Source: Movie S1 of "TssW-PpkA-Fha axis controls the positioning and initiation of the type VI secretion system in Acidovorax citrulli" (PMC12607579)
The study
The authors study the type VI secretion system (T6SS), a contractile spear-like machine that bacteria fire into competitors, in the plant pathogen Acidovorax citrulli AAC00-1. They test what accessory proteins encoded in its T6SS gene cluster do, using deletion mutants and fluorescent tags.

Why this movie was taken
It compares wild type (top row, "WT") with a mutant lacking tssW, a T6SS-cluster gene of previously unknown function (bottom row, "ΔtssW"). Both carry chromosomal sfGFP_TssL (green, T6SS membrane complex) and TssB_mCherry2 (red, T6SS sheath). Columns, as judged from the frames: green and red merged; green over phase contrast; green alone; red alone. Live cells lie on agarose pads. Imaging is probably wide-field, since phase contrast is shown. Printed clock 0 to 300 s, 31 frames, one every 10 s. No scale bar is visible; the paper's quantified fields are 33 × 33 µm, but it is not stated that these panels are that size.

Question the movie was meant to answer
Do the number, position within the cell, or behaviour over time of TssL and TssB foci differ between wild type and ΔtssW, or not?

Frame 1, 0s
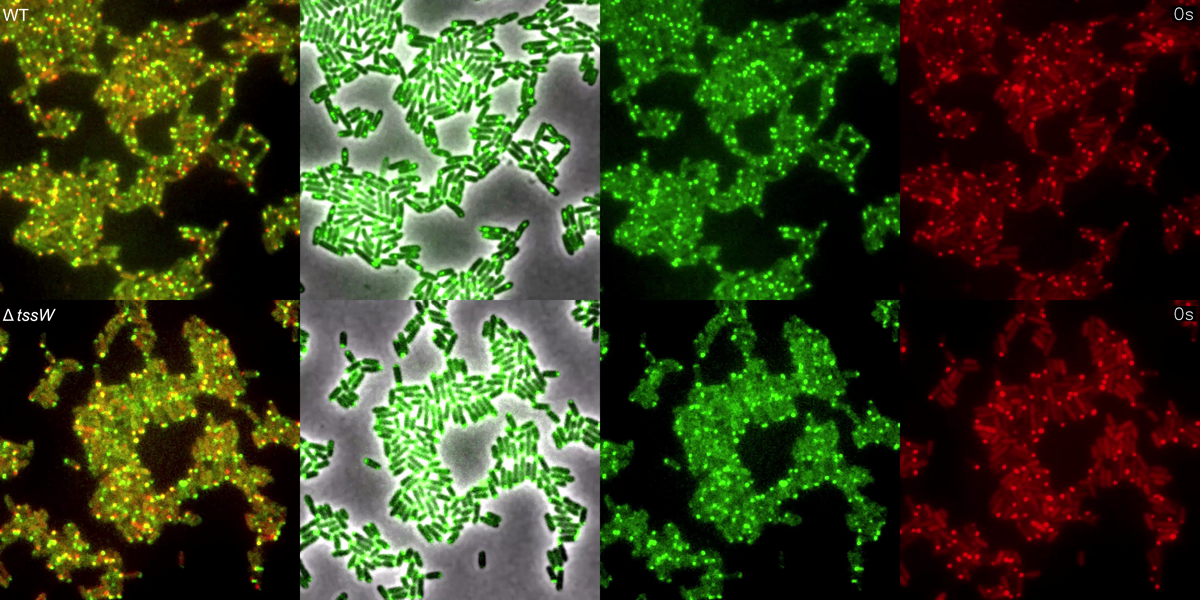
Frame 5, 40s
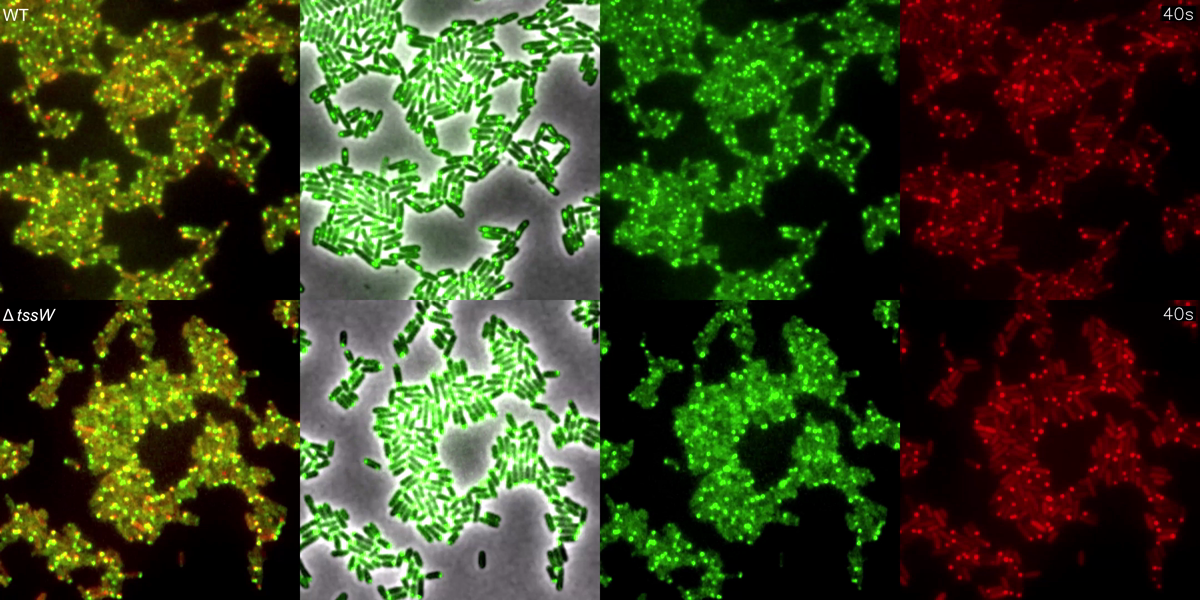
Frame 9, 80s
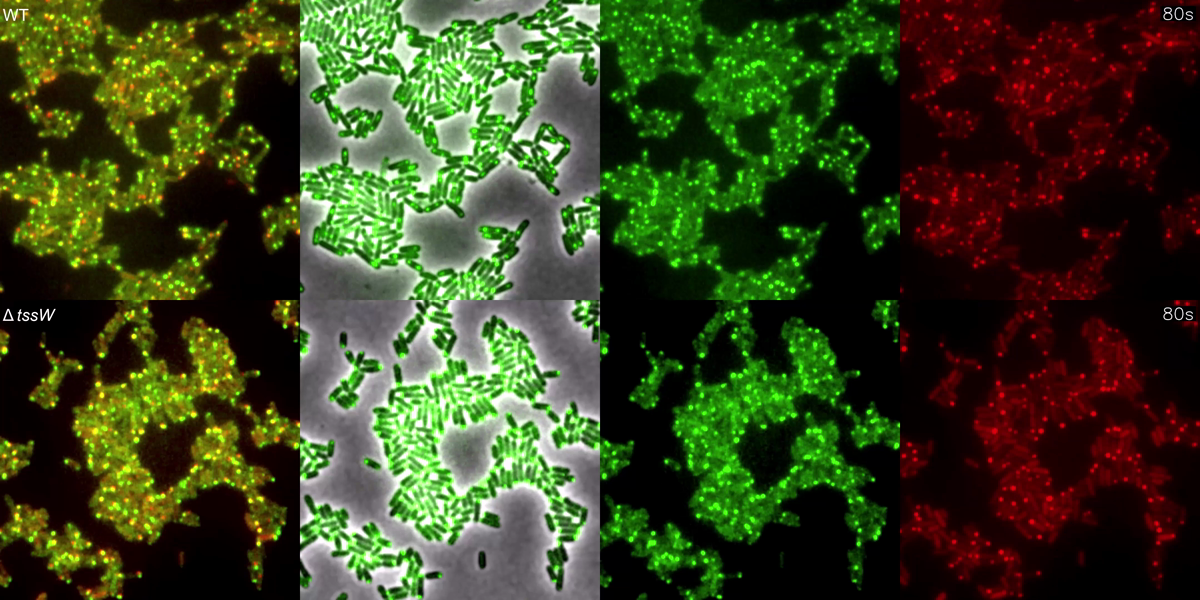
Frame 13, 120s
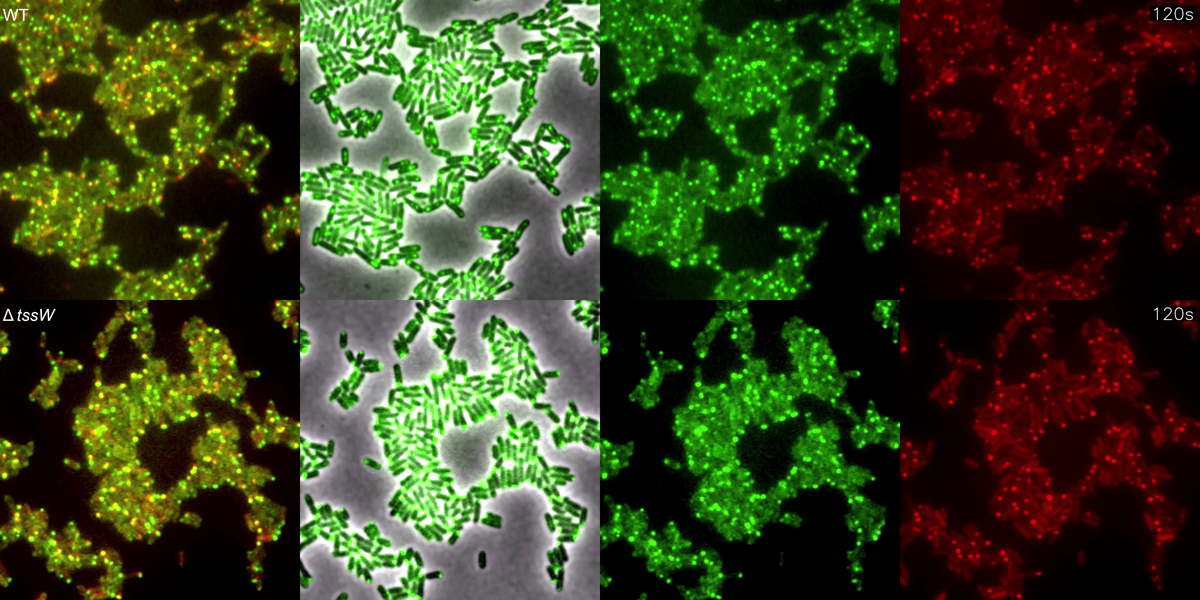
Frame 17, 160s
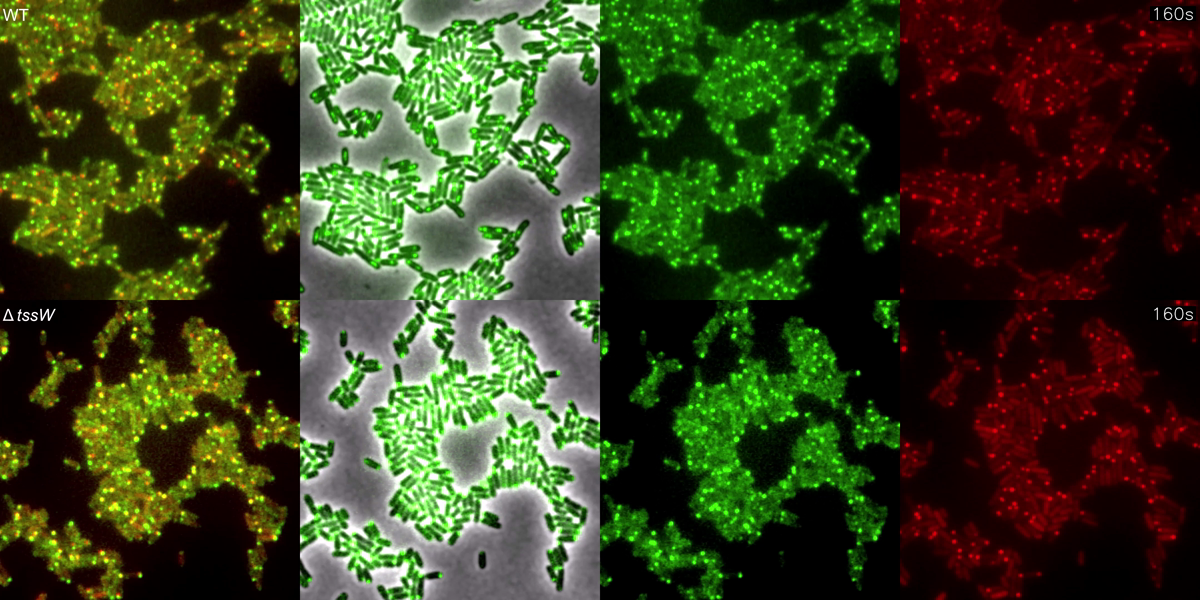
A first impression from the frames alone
ΔtssW has fewer but longer-lived TssB foci on a similar density of TssL anchors. Frames: TssL foci per cell area are similar in the two strains. TssB foci are roughly 13-30% fewer in ΔtssW, depending on threshold. Mutant TssB sites are lost at about 7-8% per 40 s against about 14% in wild type, and their median persistence is about 230 s against 150 s. Knowledge: loss of an essential baseplate or sheath part should abolish sheaths, while loss of an anchor part should remove TssL foci; neither happens here. Inference: TssW may act after anchors form, on the frequency of sheath initiation, triggering or recycling. Lower initiation with slower removal is an unusual pair and would keep standing focus numbers nearly normal while cutting cycles per cell, so a snapshot count would understate the defect. Only one field per strain is shown, each displayed at its own brightness.

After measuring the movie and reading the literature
Mutant's injection machines form rarely, last longer
In both pairs of fields compared, bacteria lacking the protein TssW formed new injection-machine (sheath) spots 2.5 to 6 times less often and lost them about half as fast; the paper already reports fewer spots and longer persistence.

The type VI sheath builds on a membrane anchor, contracts and is taken apart. A snapshot number of sheath spots mixes how often cycles start with how long each lasts. The first reader proposed rarer starts and slower endings in ΔtssW, on equal anchors.

First, what failed. Equal anchors does not hold: TssL density is similar in Movie S1 but about a quarter of wild type in the empty-vector mutant, and the paper counts fewer, polar TssL foci in ΔtssW. This undercuts the inference that TssW acts only after anchors form. The reader's lifetimes were also not reproduced.

The sheath part holds in 2 of 2 matched pairs, each with one field per strain. In Movie S1, births fall from 6.5 to 2.6 per 1000 px of cell per minute and loss from 0.84 to 0.43/min (1259 and 488 tracks). In the empty-vector pair births are 9.7 vs 1.5 and loss 1.10 vs 0.59. Both directions of the loss contrast survive excluding static foci, keeping only newly born ones, and cutting tracks at every dip, and use of isolated foci; in bright foci the vector-pair intervals overlap. Known synthetic rates are recovered. Across other strains, 5 of 5 ΔtssW-background fields lose foci more slowly than 3 of 4 tssW+ fields; the fourth, wild type with extra PpkA, overlaps.

The paper already reports this. It states that TssB foci fall and persist longer, citing this movie, and plots both in Fig 2B and 2D; Fig S2A appears to show these same fields. Rarer, slower assembly is also known from V. cholerae lacking TssA. What remains is a birth rate, which follows from the two plotted numbers.

Cause is untested here. Weak PpkA/Fha activation and loss of the non-polar anchor fit the paper's rescue data. Whether polar foci are simply slower in any strain stays open: a pole measure recovers the direction of the TssL shift and shows pole-classed wild-type foci still being lost faster than mutant ones, but it barely separates TssB from random positions. Re-firing within 10 s cannot be excluded. The idea that PpkA and TssW set persistence separately from initiation weakened once brightness was matched.

Verdict: sheath observation real and repeated; anchor claim not general; already in the source paper.

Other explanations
1. Noise, focus, bleaching or display scaling (0.05). For: WT loses focus contrast with time. Against: per-frame scaling, matched noise, early and late halves, second pair.
2. Crowding breaks WT tracks (0.1 as main cause). For: isolated foci have lower loss in every strain. Against: the contrast stays in isolated foci.
3. Re-firing at one site read as persistence (0.15 as main cause). Against: cutting tracks at every dip or gap keeps it, 1.23 vs 0.70 and 1.60 vs 0.97. Re-firing within 10 s would be missed.
4. Polar foci last longer in any strain (0.25). For: in 6 of 7 fields the pole-classed foci have the lower loss. Against: pole-classed WT foci are lost at 0.77 and 1.00, mutant at 0.39 and 0.53. The pole measure recovers the paper's TssL direction (WT 0.13, 0.11; ΔtssW 0.32, 0.43; random 0.13-0.17) but far below the paper's near-total polarity, and for TssB is near random (0.14-0.21), so this test is weak and the rival undecided.
5. Inert TssB aggregates (0.1 as main cause). For: 29% of starting foci last the whole movie in ΔtssW, 7% in WT. Against: excluding whole-movie foci leaves 0.91 vs 0.58 and 1.13 vs 0.69.

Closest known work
PMC12607579 (source; opened in part): same strains and movie; fewer TssB foci, longer persistence. Differs: fewer TssL foci; no birth rate in what I read.
PMC6745524 (opened, passages): V. cholerae without tssA still kills and assembles sheaths at significantly reduced speed; the abstract says this class raises speed and frequency of assembly. So rarer plus slower is a known pairing; protein and organism differ. Loss of tagA cuts contractions per cell per minute threefold, but its sheaths are less stable.
PMC7614798 (opened, passages): TagV, outer-membrane lipoprotein needed for full T6SS activity in Serratia; no sheath lifetime in the passages read.
PMC6657622 (not opened): PpkA activity and TagQ-TagR needed for TssK assembly in P. aeruginosa.
Left as new: only the measured birth rate.

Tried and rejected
Green-based masks (haze; a check, seen), replaced by phase masks, which keep a few spurious patches. Single-cell outlines failed (checks crashed); their small polar/non-polar splits did not show the paper's polar shift and are not used. A first version of the pole and bootstrap tests returned nothing and was rerun. TssL loss shows no strain difference (0.21 vs 0.24; vector 0.21 vs 0.21). The PpkA persistence idea weakened when brightness was matched.

